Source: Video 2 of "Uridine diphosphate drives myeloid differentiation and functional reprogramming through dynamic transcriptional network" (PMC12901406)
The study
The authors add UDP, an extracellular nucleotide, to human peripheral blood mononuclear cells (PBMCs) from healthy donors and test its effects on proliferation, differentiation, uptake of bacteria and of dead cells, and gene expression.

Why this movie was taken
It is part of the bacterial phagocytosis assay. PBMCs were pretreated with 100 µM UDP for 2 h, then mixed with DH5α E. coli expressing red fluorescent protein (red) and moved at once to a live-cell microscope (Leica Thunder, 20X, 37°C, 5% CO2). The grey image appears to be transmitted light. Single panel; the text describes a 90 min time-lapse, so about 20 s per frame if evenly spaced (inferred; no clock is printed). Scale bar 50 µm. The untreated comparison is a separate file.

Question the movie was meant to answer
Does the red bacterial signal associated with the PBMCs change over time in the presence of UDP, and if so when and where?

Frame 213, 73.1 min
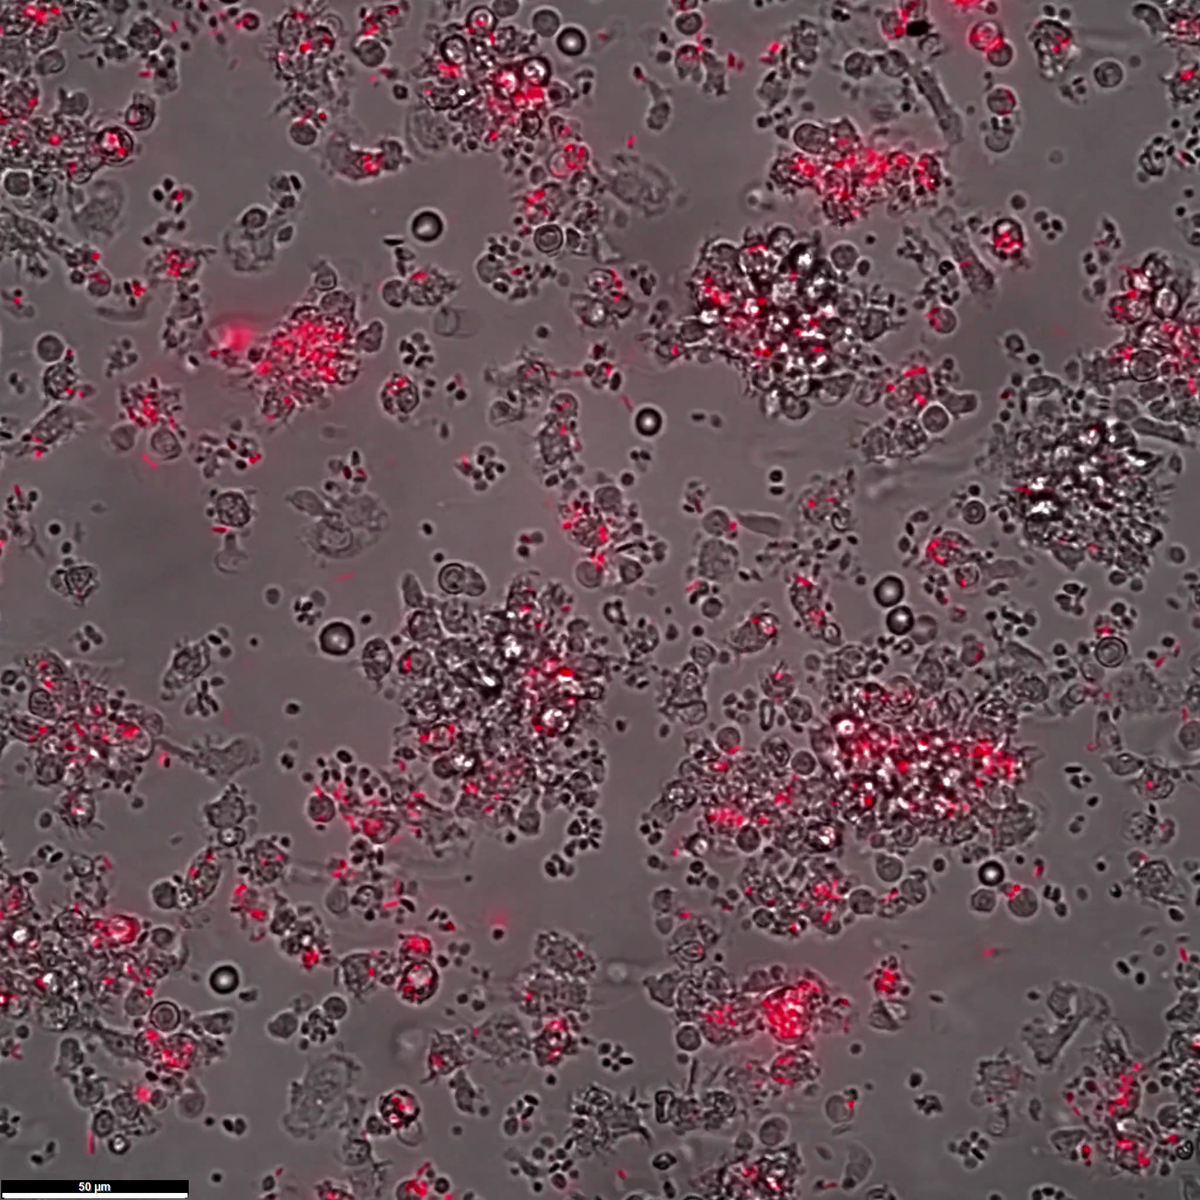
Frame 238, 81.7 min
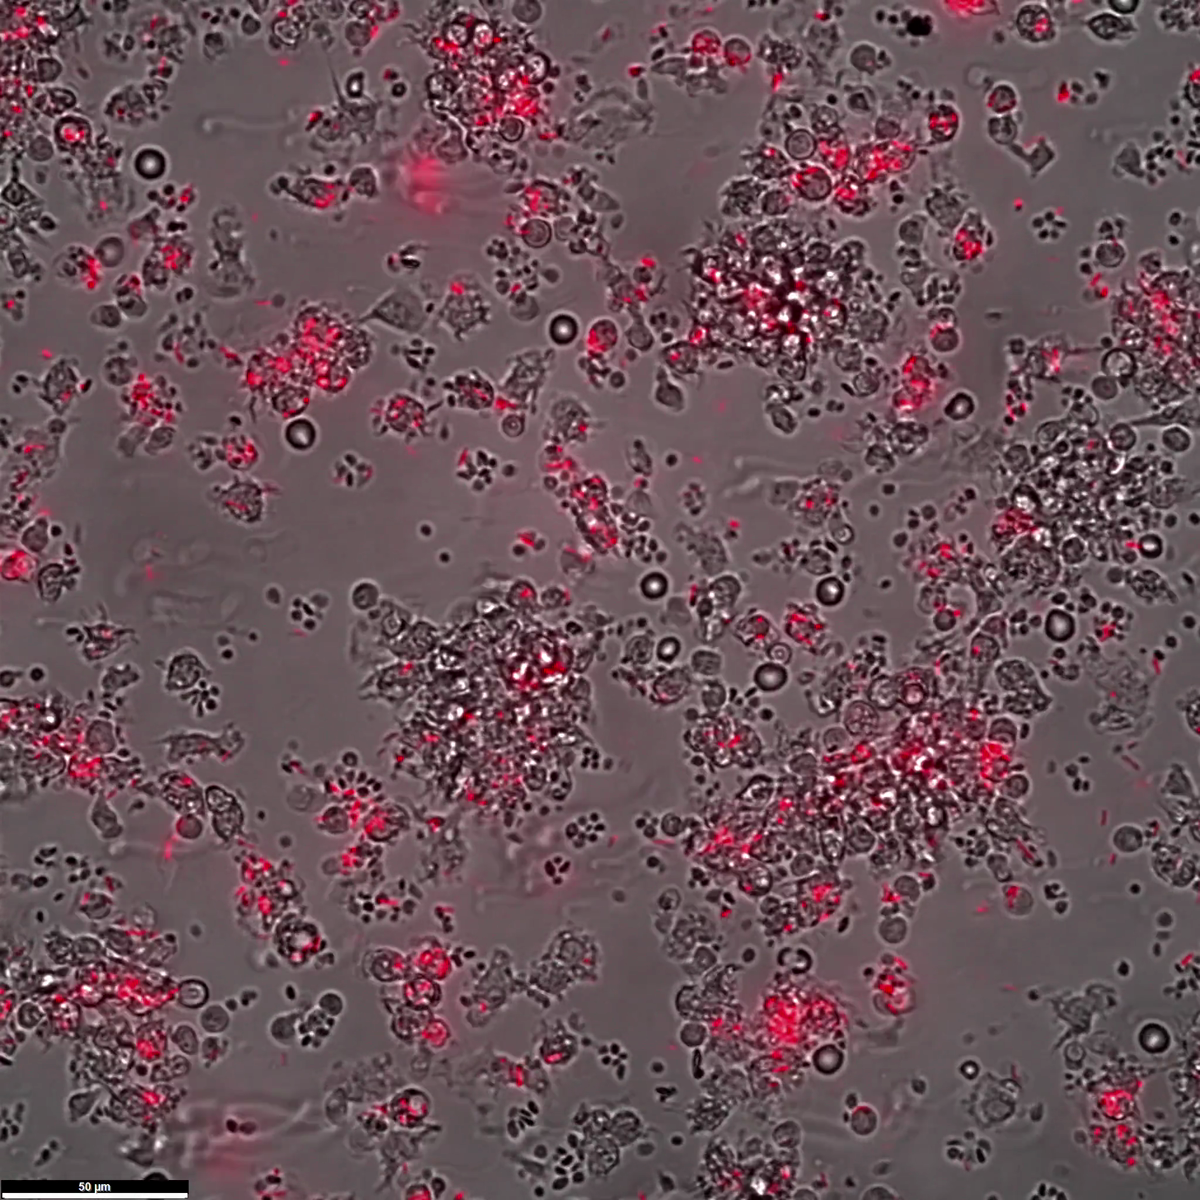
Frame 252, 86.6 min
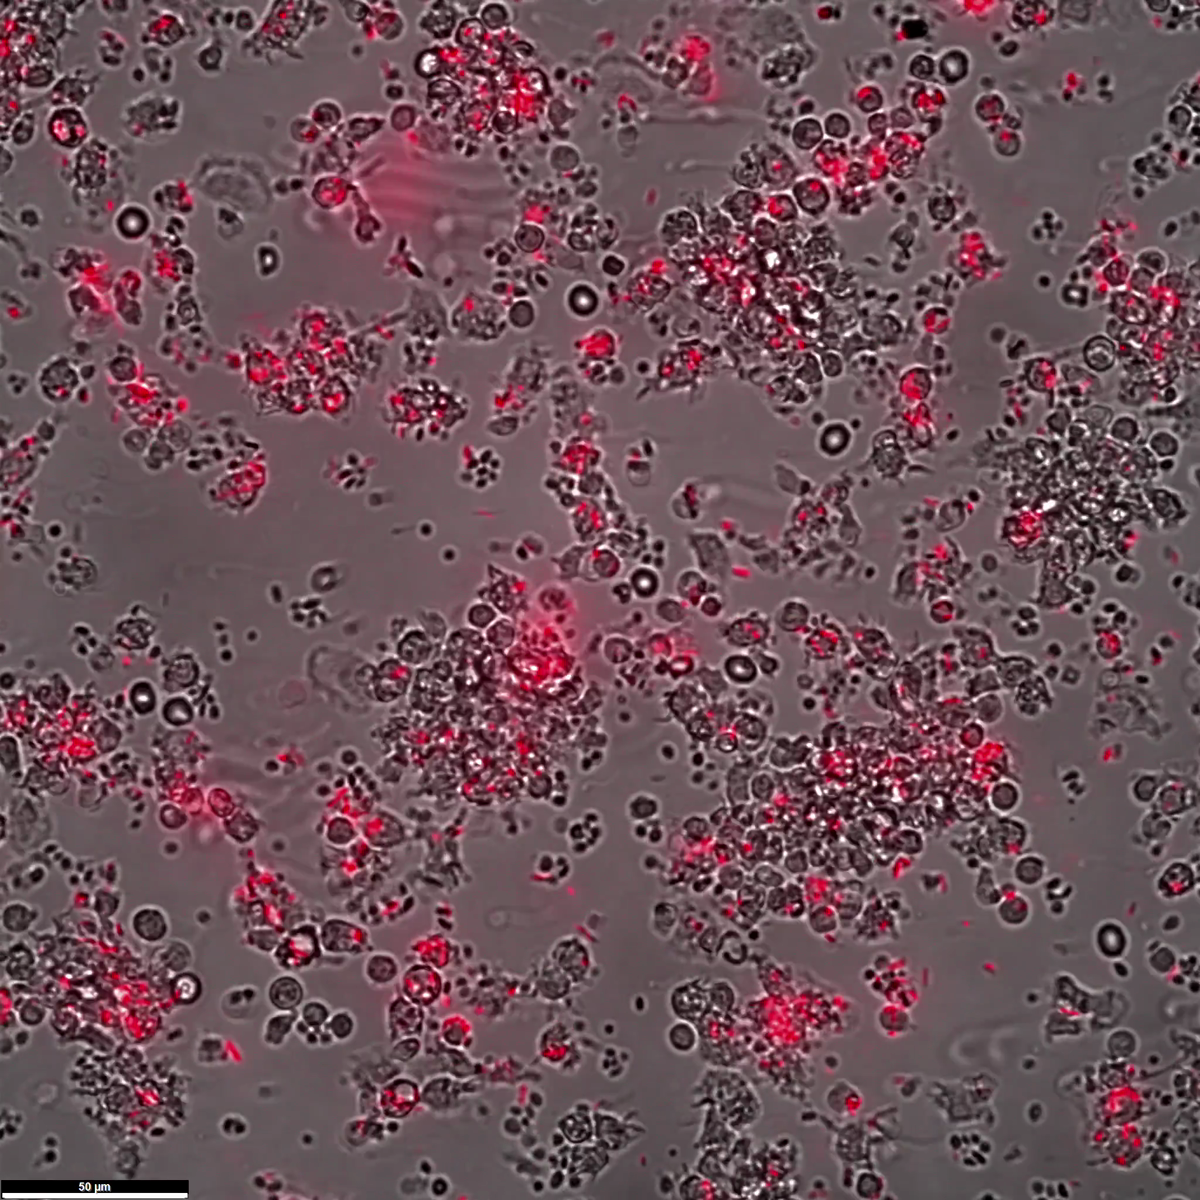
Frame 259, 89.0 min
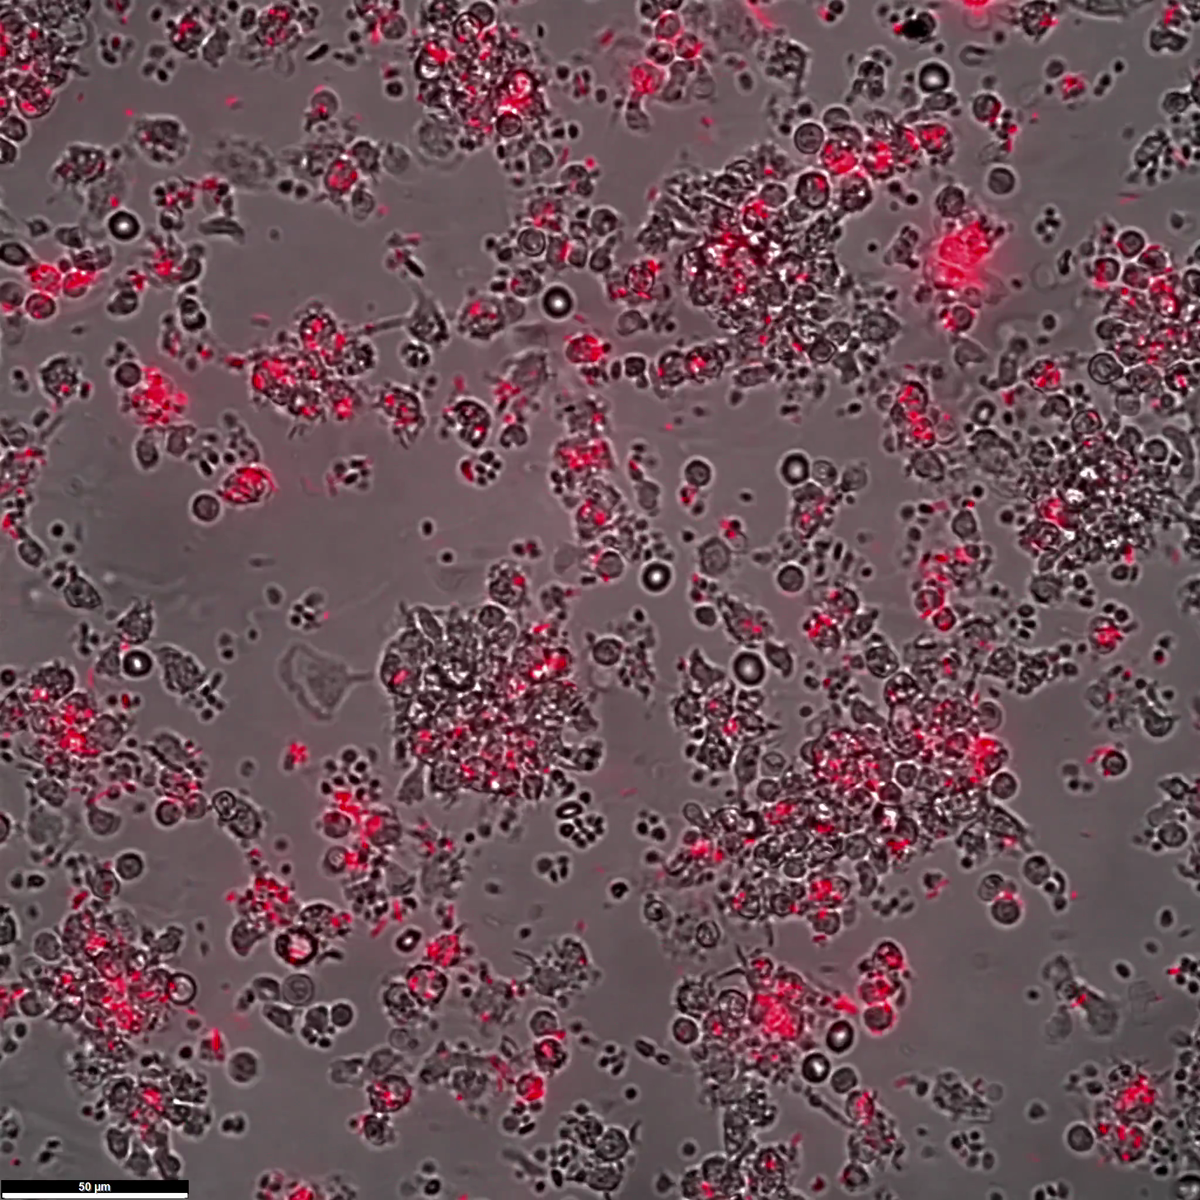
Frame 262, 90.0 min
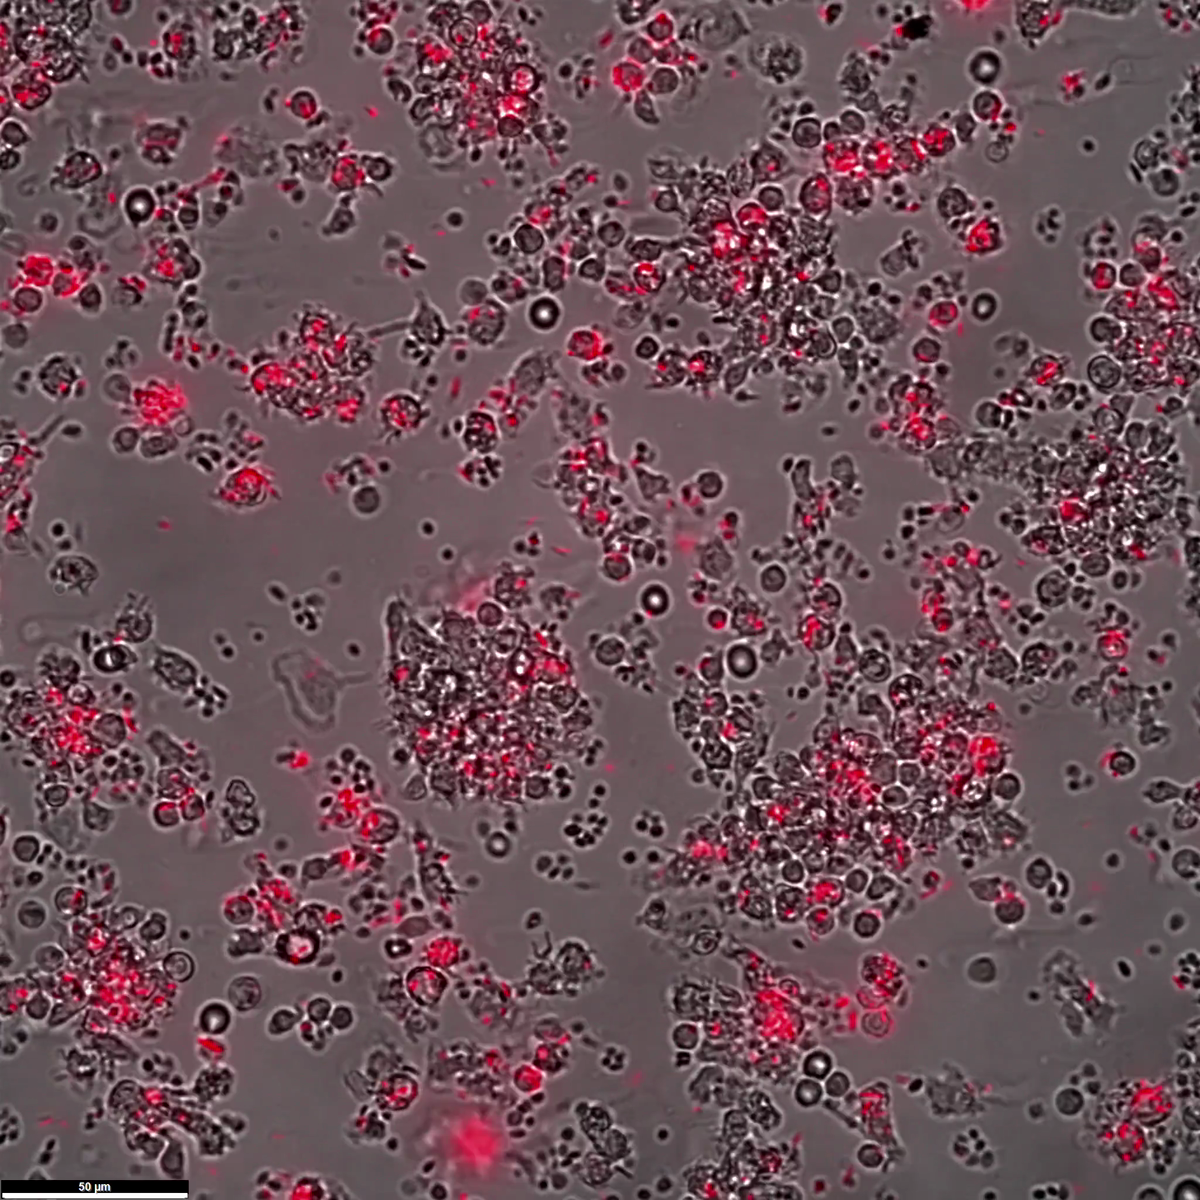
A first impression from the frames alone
A ruffled cell and an RFP-filled round cell come to share one outline. Seen: a ruffled, probably monocytic cell with little RFP meets a round RFP-filled neighbour by about 83 min. The two stay distinct to about 86 min, overlap at 86.6 min, and share one outline with RFP across it from about 88.3 min to the end. Inference: a phagocyte may gain many bacteria at once by engulfing an already loaded cell, or by stripping bacteria from it, instead of taking rods singly. The same study tests uptake of dead cells, so bacterial and dead-cell uptake could be mixed in one RFP reading. One cell climbing over the other would look similar.

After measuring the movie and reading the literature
Two bacteria-coated bodies merged with ruffled cells
Twice in one movie, a ruffled blood cell met a small round body with red bacteria on it and within about a minute the two showed a single outline carrying the bacteria, but the images cannot tell swallowing from overlap or from stripping of bacteria.

The tests that would show uptake (z-stack, membrane and viability dyes, inside/outside staining) cannot be run on these files. What follows is about outlines and red signal.

The observation holds. A ruffled cell, probably a monocyte (inference), picks up one red rod at about frames 210-218. Nearby, a pale round body 7-8 µm across docks at the rod-bearing edge of a rosette of small dark particles at 223-225, and red accumulates there. The red lies mostly at its rim by 250-251, though not at 236-249. It is better called a body carrying bacteria than a filled phagocyte. The two touch from about frame 241, overlap at 252 and share one smooth outline from 253 (86.9 min) to the end. Projected area falls from about 1850 px2 for the pair to 1200-1400, and red area in the ruffled half rises from 158 px at frame 249 to 639 at 253. Splicing, drift, saturation and a focus jump do not explain this.

A second event in the same movie has the same form: contact at 199-200, a rim within the outline at 202, one outline from 203 to about 221. It then enters a clump and its red forms two patches, so lasting union is not shown. The count is 2 events in the UDP movie and 0 clear in 16 objects sampled in the untreated movie. That is too few to involve UDP.

Engulfment, whole or piecemeal, is the best reading (about 0.45). Overlap is close behind (about 0.3): the area falls to about that of the larger cell, a dome and crescent persist, and in a contact control one of two unlabelled neighbours was obscured for about two frames before it was seen apart, although neither merged. Stripping of rods is also open (about 0.22). Total local red rises about 50%, so it cannot prove transfer, and some rods look external at the end.

The paper reports field-level RFP per cell and tests dead-cell uptake separately with HeLa cells; Figure 4, Figure 5 and DataSheet1 do not show the event. The kind of process is known: macrophages extract bacteria from bacteria-coated apoptotic cells and eat the cells in pieces (PMC13645013). What is left as new is a probable example in fresh human PBMCs with E. coli, and a caution that whole-field RFP can mix routes.

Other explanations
(a) Overlap without uptake. For: area falls to about that of the larger cell, dome and crescent persist, and an unlabelled neighbour's rim was lost for about two frames before it was seen apart. Against: red enters the lower half and the outline stays smooth for 10 frames in event 1 and about 6 min in event 2. About 0.3.

(b) Stripping of rods from the body. For: rim red at 250-251 becomes rods fanned over the ruffled cell at 252-258. Against: no emptied body is seen leaving; the clear round cell at lower left in 253 is probably a newcomer, since another appears by the rosette in the same frame. About 0.22.

(c) Fusion: no evidence, under 0.03.

(d) Drift, splice, focus jump or saturation: excluded for the merging. Part of the RFP rise may be rods coming into focus or drawn from the rosette (tail at 253).

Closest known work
Nearest: PMC13645013 (opened by passages): mouse and human macrophages meeting P. aeruginosa-coated apoptotic cells ruffle, extract bacteria and take dead material piecemeal. Same: bacteria gained from a bacteria-coated body. Different: differentiated macrophages, proven apoptotic targets, another bacterium. Left as new: only a probable example in unsorted fresh human PBMCs with E. coli, body unidentified.

PMC5158079 (opened by passages): epithelial cells internalise P. aeruginosa bound to dead cells. PMC7841155 (opened by passages): bacteria bind apoptotic cells and raise efferocytosis in mouse macrophages. PMC4786427 (opened by passages): Francisella passes between live macrophages, which then separate; in event 1 no separation is seen in 10 frames. PMC12043706 (opened by passages): merocytophagy raised by E. coli LPS, over hours. PMC6571464 (not opened, abstract only): cannibalistic efferocytosis accumulates cargo.

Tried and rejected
Drift, splice, saturation and focus jump: rejected as causes. Texture segmentation: unstable because the rosette touches the cells; replaced by radial contours, then tested with shifted start points (frames 254 and 262 poorly constrained). RFP conservation: fails as a test, total rises about 50%. 'RFP-filled phagocyte': weakened. Contact control: 2 of 2 unlabelled neighbours did not merge, but one was briefly obscured. Later fate of event 2: not resolvable in a clump. Survey of tracked objects: one further case in main, none clear in Video1; a Video1 object at x~880-920, frames 185-245, stayed one compact red blob. No comparison of rates: small sample by eye and different crowding.

